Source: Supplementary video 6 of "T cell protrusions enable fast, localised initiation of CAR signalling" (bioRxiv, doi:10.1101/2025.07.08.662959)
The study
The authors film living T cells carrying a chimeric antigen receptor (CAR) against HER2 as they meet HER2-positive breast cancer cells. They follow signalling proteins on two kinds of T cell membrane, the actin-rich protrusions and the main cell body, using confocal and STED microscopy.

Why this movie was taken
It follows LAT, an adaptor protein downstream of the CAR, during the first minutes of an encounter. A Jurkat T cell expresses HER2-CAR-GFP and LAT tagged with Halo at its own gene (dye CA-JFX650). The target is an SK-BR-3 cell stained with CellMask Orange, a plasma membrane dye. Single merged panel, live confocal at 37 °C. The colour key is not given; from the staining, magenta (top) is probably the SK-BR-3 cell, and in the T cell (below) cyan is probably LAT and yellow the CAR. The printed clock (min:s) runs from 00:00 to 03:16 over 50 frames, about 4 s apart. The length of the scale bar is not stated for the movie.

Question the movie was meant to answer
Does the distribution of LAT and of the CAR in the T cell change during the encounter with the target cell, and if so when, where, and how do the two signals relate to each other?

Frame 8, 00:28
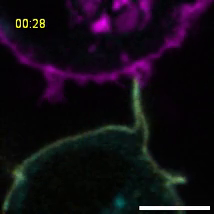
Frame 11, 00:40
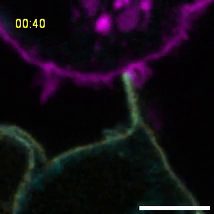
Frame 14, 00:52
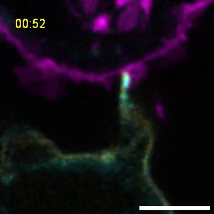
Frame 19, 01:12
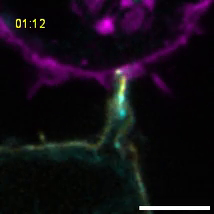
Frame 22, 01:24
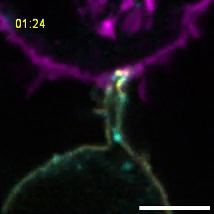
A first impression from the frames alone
LAT brightens at the contact before a clear CAR cluster is resolved. Seen: LAT increases at the tip at 00:48-00:52, with only a smaller CAR rise. The strong CAR-rich segment is obvious only at 01:12 in these sheets. Expected from T cell receptor work: receptor clustering and ZAP-70 precede LAT clustering. Inference: a few engaged CARs below detection may suffice to gather LAT, LAT vesicles may dock at the tip, or LAT may pre-concentrate in a thickening protrusion before HER2 traps much CAR.

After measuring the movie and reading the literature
LAT gathers before most of the CAR
In one filmed contact, where a finger of a CAR T cell settled on a cancer cell, the signalling adaptor LAT reached half of its final clustering about 19 seconds before the bulk of the CAR did, although a small CAR spot appeared at the very tip at almost the same moment as the LAT cluster.

A CAR T cell finger touches the cancer cell, and the textbook order is receptor first, then ZAP-70, then the adaptor LAT. The first reader saw LAT brighten at the finger tip before a clear CAR cluster. That is real, in one clean event. After unmixing, LAT in the finger rises from a steady 69±5 to 114, 152 and 176 at 48, 52 and 56 s. CAR goes from 64±7 only to 74, 93 and 93, and reaches 124-165 from 68 s on. LAT is half-way up at 47 s, CAR at 66-67 s.

"Before CAR" needs care. A small CAR spot passes threshold one frame after LAT, dips again at 60 s, and at the very end of the finger both rise about 1.5-fold together. The brightest LAT sits just below that spot and then slides away. The authors' Fig. 3Ciii shows this. So LAT leads in bulk; which began first is not resolved at 4 s per frame in one plane.

The cause is untested: this cell has no ZAP-70, phospho-LAT, neutral membrane dye or z-stack. My best reading is that a modest number of engaged CARs starts LAT assembly, which saturates fast, while HER2 keeps trapping CAR. In the ZAP-70 movie a similarly small CAR step comes with a ZAP-70 spot in the same frame. A single TCR binding event can produce a condensate of hundreds of LAT molecules. Membrane thickening alone is unlikely, since CAR is itself a membrane protein; the Lck movie agrees, weakly. An earlier CAR cluster in another plane, or vesicle delivery from one, remains possible.

A second contact of the same cell agrees only partly: LAT exceeds CAR for four frames, but both were equal just before and jump together later. No other movie opened shows LAT.

The paper says LAT follows CAR clustering and ZAP-70 recruitment, and its averages agree: CAR is enriched at 4 s, LAT at 8 s. That speaks against a general rule. But the CAR curve comes from a different cell line, and paired timing in LAT cells is not plotted in the figures I opened. The published text keeps the claim. This exemplar does not show the stated order in its bulk signal, and does not refute it. LAT clustering from few engaged receptors, and LAT domains beside receptor domains, are known for the TCR. I rate it a new case of a known kind. Paired half-rise times in the authors' 22 LAT events would settle it.

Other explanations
1. CAR clustered first in an adjacent plane or at the edge (about 20%). For: one confocal plane; the finger widens and shaft CAR falls from 405 to 335-355 at f11-14; the authors' averages show CAR first. Against: LAT is bright in the same plane beside the small CAR spot. Needs z-stacks; not excluded.
2. LAT vesicles docking (about 10%). For: cytoplasmic LAT rises at f13 (3.5-5.5 to 10-12.5) and bright LAT puncta exist. Against: no inbound LAT punctum in the f10-12 kymograph; authors' STED places LAT clusters on the protrusion membrane; membrane LAT clusters precede vesicles in TCR-activated Jurkat cells (PMC5964120). Out-of-plane delivery is not excluded.
3. Membrane thickening or folding as the sole cause (about 3%). For: the finger changes shape at f12-14. Against: CAR, itself a membrane protein, rises much less than LAT. The Lck movie agrees but is a weak test: Lck at the CAR maximum goes from 107-117 to 74-91, yet in another cell, at a moving position, with some clipped pixels. No neutral dye in this movie.
4. CAR-independent LAT gathering (about 2%). For: order only. Against: no LAT enrichment in resting protrusions.
Bleed-through or LUT effects: unlikely; magenta cancels in unmixing and the LAT peak sits below the magenta edge.

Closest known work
Nearest: PMC13187322 (text opened in part; published version of the source): same experiment and LAT-CAR segregation, states CAR first; no paired timing in the passages read.
PMC9718779 (opened in part): a single pMHC:TCR binding event triggers an abrupt condensate of hundreds of LAT molecules, mean delay about 23 s. Same idea of LAT clustering without a receptor cluster; differs in using TCR on bilayers.
PMC6336795 (opened in part): receptor, then ZAP-70, then LAT-complex lags (about 10 s for ZAP-70 to GRB2 at 37 °C) and LAT domains beside receptor domains. Same segregation; opposite bulk order, on antibody-coated glass.
PMC5964120 (opened in part): membrane LAT microclusters form in seconds, before vesicles; no CAR.
PMC12071625 and PMC8292983: abstracts only. PMC12265740 is the source preprint.
Left as new: the measured bulk lag of about 19 s, LAT before CAR, in one CAR protrusion contact.

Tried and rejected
Saturation, duplicate frames and LUT impurity do not produce the lag. Window size does not change it. Global drift of the LAT/CAR display is rejected: the body-membrane ratio stays 0.80-1.09. The ratio outside the finger failed as a control, because cytosolic LAT inflates it. Using the faint magenta signal as a membrane reference was dropped as too weak. Video 3 shows contacts by SK-BR-3 projections, so it gives no equivalent T cell finger event for a thickening test. Video 1 is too slow (15 s per frame).

